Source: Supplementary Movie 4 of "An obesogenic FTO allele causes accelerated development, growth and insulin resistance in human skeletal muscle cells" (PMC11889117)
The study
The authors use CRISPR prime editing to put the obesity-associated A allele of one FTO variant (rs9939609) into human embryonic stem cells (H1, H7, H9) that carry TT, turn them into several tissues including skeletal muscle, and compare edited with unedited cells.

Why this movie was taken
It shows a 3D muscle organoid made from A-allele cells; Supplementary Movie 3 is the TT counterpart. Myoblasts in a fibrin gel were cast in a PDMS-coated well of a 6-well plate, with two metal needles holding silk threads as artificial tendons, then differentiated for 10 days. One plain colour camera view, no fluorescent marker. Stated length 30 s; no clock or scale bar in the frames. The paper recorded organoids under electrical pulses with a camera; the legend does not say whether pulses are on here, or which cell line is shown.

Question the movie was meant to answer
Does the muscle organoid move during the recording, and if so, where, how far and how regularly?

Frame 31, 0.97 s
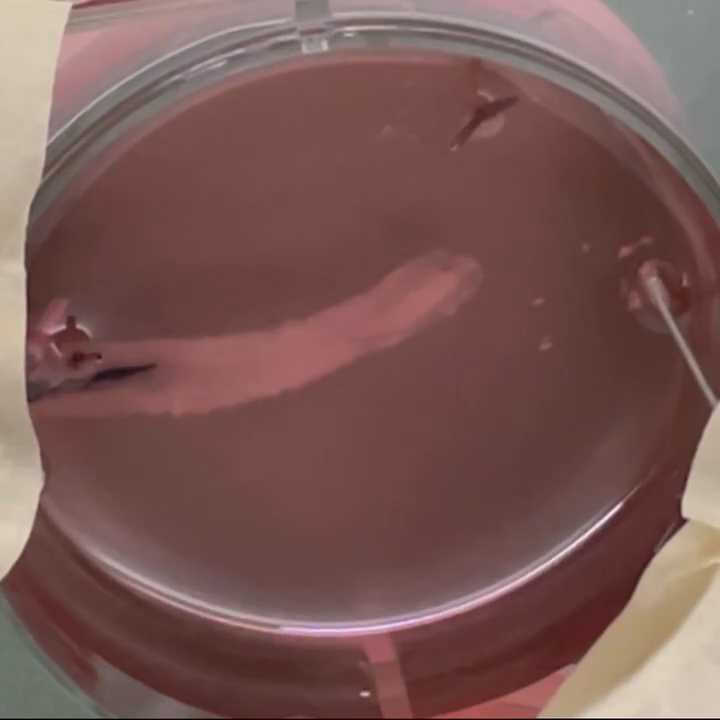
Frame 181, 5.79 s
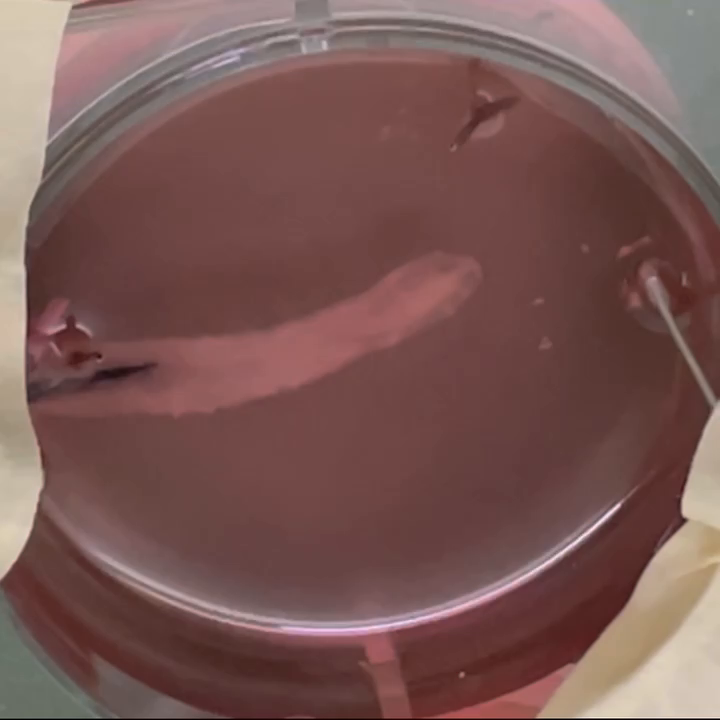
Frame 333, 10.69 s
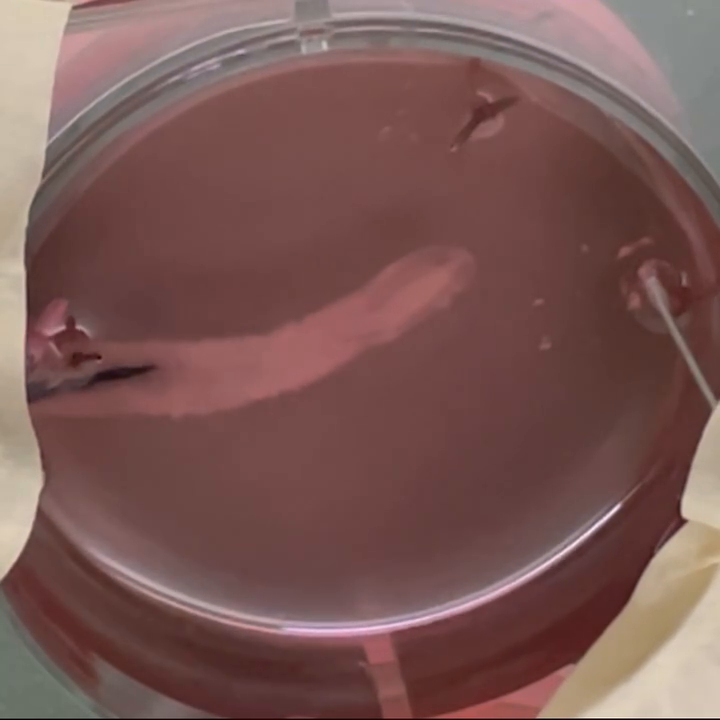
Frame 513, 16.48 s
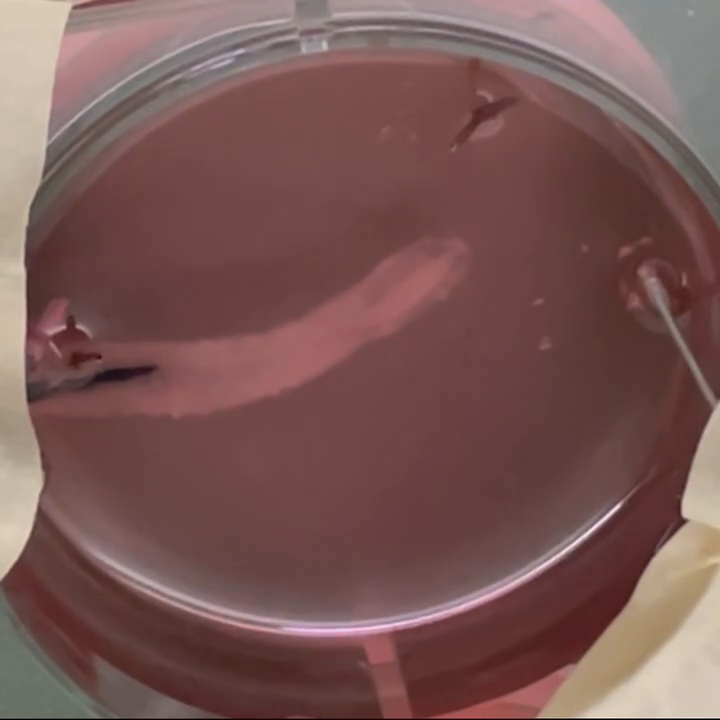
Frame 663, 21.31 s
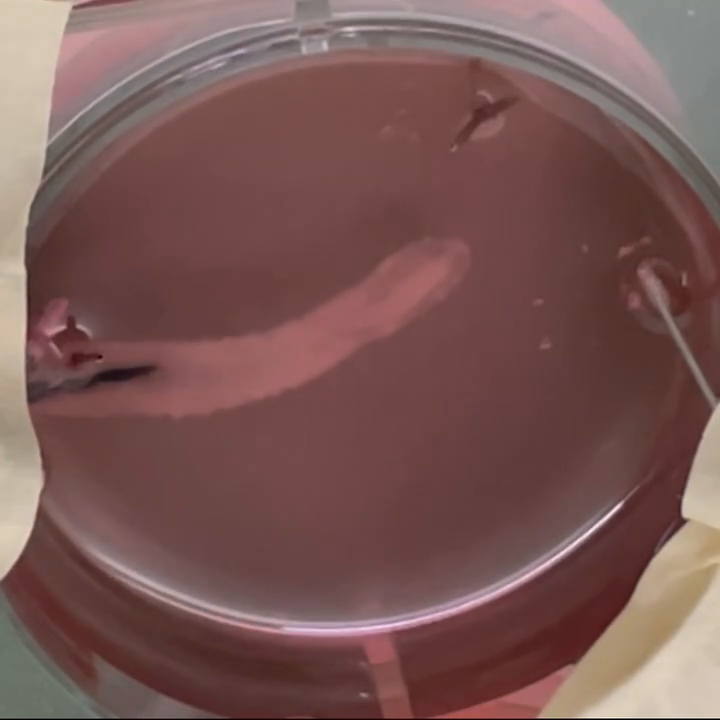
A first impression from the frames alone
The paced-looking strip changes its resting posture during the recording, with a sudden step on one edge and a slow drift on the other, without losing a beat. Seen: in the kymograph the first nine or so beats share one baseline. The concave-side edge then steps up within about one beat near 9.4 s and keeps rising. The opposite edge starts at about the same time but rises smoothly, levelling near 16 s. Frames at nearly the same beat phase, 10.27 and 17.99 s, show the tip displaced sideways by a few percent of visible strip length, while the rod and bubbles stay put. The beats stay on schedule. My earlier notes treat this as one gradual bend; the two edges suggest a fast event followed by slow creep. Inference: a myotube bundle or fibrin link on one side may have slipped, torn or gained tone, after which the soft strip crept viscoelastically to a new balance. Slippage at the mount or a small medium disturbance are the main non-muscle alternatives. A glint in the liquid outside the well also changes place between about 6 and 8.6 s, so a slight tilt, touch or lighting change is possible.

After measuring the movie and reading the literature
Twitching muscle strip slowly swings sideways while beating
In one film of one lab-grown human muscle strip twitching about once a second, the free end begins about nine seconds in to swing sideways by roughly its own twitch distance and settles some seven seconds later without missing a beat, but both edges move together, so the claimed jump on one edge only comes from where the line was sampled.

One strip of human muscle grown from A-allele stem cells twitches in a well, fixed at the left with its visible right end free. It twitches every 30 frames with no missed beat. The TT strip in Movie 3 has the same period and clips are seen in that well, so pacing is very likely, though the legend does not say so.

The posture change is real, once in one strip. The free end starts to swing toward the upper wall near 9 s and settles near 16 s. Beat-matched, the tip moves about 20 pixels, roughly 0.8 mm, almost exactly sideways; a twitch moves it about 18 pixels. Walls, bubbles, rod and mount move about one pixel or less.

The feature that made the finding interesting is not there. Measured perpendicular to the strip, both edges shift in the same beats at all four free-end sites; at the two sites where both could be fitted, time constants are about 3 s on each edge and adding a step does not help. The original kymograph line crosses a tilted strip that also shortens with each beat: there the beats show on one edge and cancel on the other, and 40 pixels further out the pattern reverses. This is the refutation the first reader named.

The cause is untested. The distal end starts first, as an incomplete return after the 8.5 s beat, and the shift partly reverses at the end. In four of six edge traces the shift is gained mainly across the twitch; one trace fits steady movement and one is ambiguous. That leans toward a loose strip carried by its own twitches to a new rest position, at about 42%, but leaves slow flow or a hand movement at about 30%: the view shifts half a pixel from about 7.7 s and a glint flickers at 7.8-9 s, though larger disturbances later have no such effect. A tear or slip is unlikely: no split, tip twitch kept, some return. One-sided tone cannot be excluded without calcium or force data.

The TT strip shows only slow drift of 2 pixels or less; one strip per genotype says nothing about the allele. The paper does not mention the shift, and Fig 2e-f show averages only. The nearest paper opened describes twitch-driven bending of muscle strips, without a rest-posture shift in the passages read. What remains is a caution: displacement read along a fixed line mixes shortening with sideways swing.

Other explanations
(a) Slow medium flow, plate tilt or hand movement pushing the free end. For: view shift and glint precede onset; partial return; convex 385 moves steadily. Far lead also shifts by up to about 0.7 px relative to the wall from about 9.7 s. Against: 4 of 6 traces gain little between twitches. Bubbles stay, but they may be stuck to a surface and are no flow tracer. About 30%.
(b) One-sided rise in resting tone or incomplete relaxation. For: distal edge fails to return fully after the 8.5 s beat; bend toward the concave side. Against: no resting shortening along the axis; no calcium or force. About 16%.
(c) Tear or slip of a bundle or fibrin link, then creep (first reader). For: onset within 1-2 beats; opposite dip near the mount; creep-like approach. Against: no one-edge step, no visible split, twitch kept, partial return. About 6%.
(d) Mount or suture slippage. For: embedded strand tip tilts about 0.7-1 px. Against: small, gradual, later than distal onset; visible mount steady, though its left part is out of view. About 5%.
(e) Camera or codec artefact. Against: references move about 1 px against 20. Under 1%.

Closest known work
Nearest: PMC13658790 (opened by keyword passages): centimetre-scale muscle/scaffold strips bend under electric pacing, return to a passive state after each contraction, and free constructs are moved by their twitches. Same: twitch-driven bending and displacement of soft muscle. Differs: designed bilayer; no shift of rest posture during pacing in the passages read. What is left as new: only the description of one such shift in one strip.
PMC6389954 (opened by keyword): minutes of stimulation remodel viscoelastic matrix; force, no posture shift.
PMC7127912 (opened by keyword): 1 Hz twitches deflect a flexible substrate; no baseline episode in passages read.
PMC4337710 (opened by keyword): human myobundles paced at 1 Hz bend a frame; no drift in passages read.
PMC13247415 (opened by keyword): not relevant to drift.
Nine searches returned no report of a one-off posture shift, but they match titles and abstracts only, so such an incidental event could be missed.

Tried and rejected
One-edge step (refuted). Keyframe artefact (rejected). Whole-scene drift (about 1 px or less). Steady movement independent of beats (disfavoured in 4 of 6 traces, not excluded). Reference tracking in a check failed to save (error), redone in a check. Vertical-column edges are contaminated by axial shortening at x=410-440, so normals were used; convex normals at 415-440 jump and were left out of fits. Repeat in TT strip (absent).

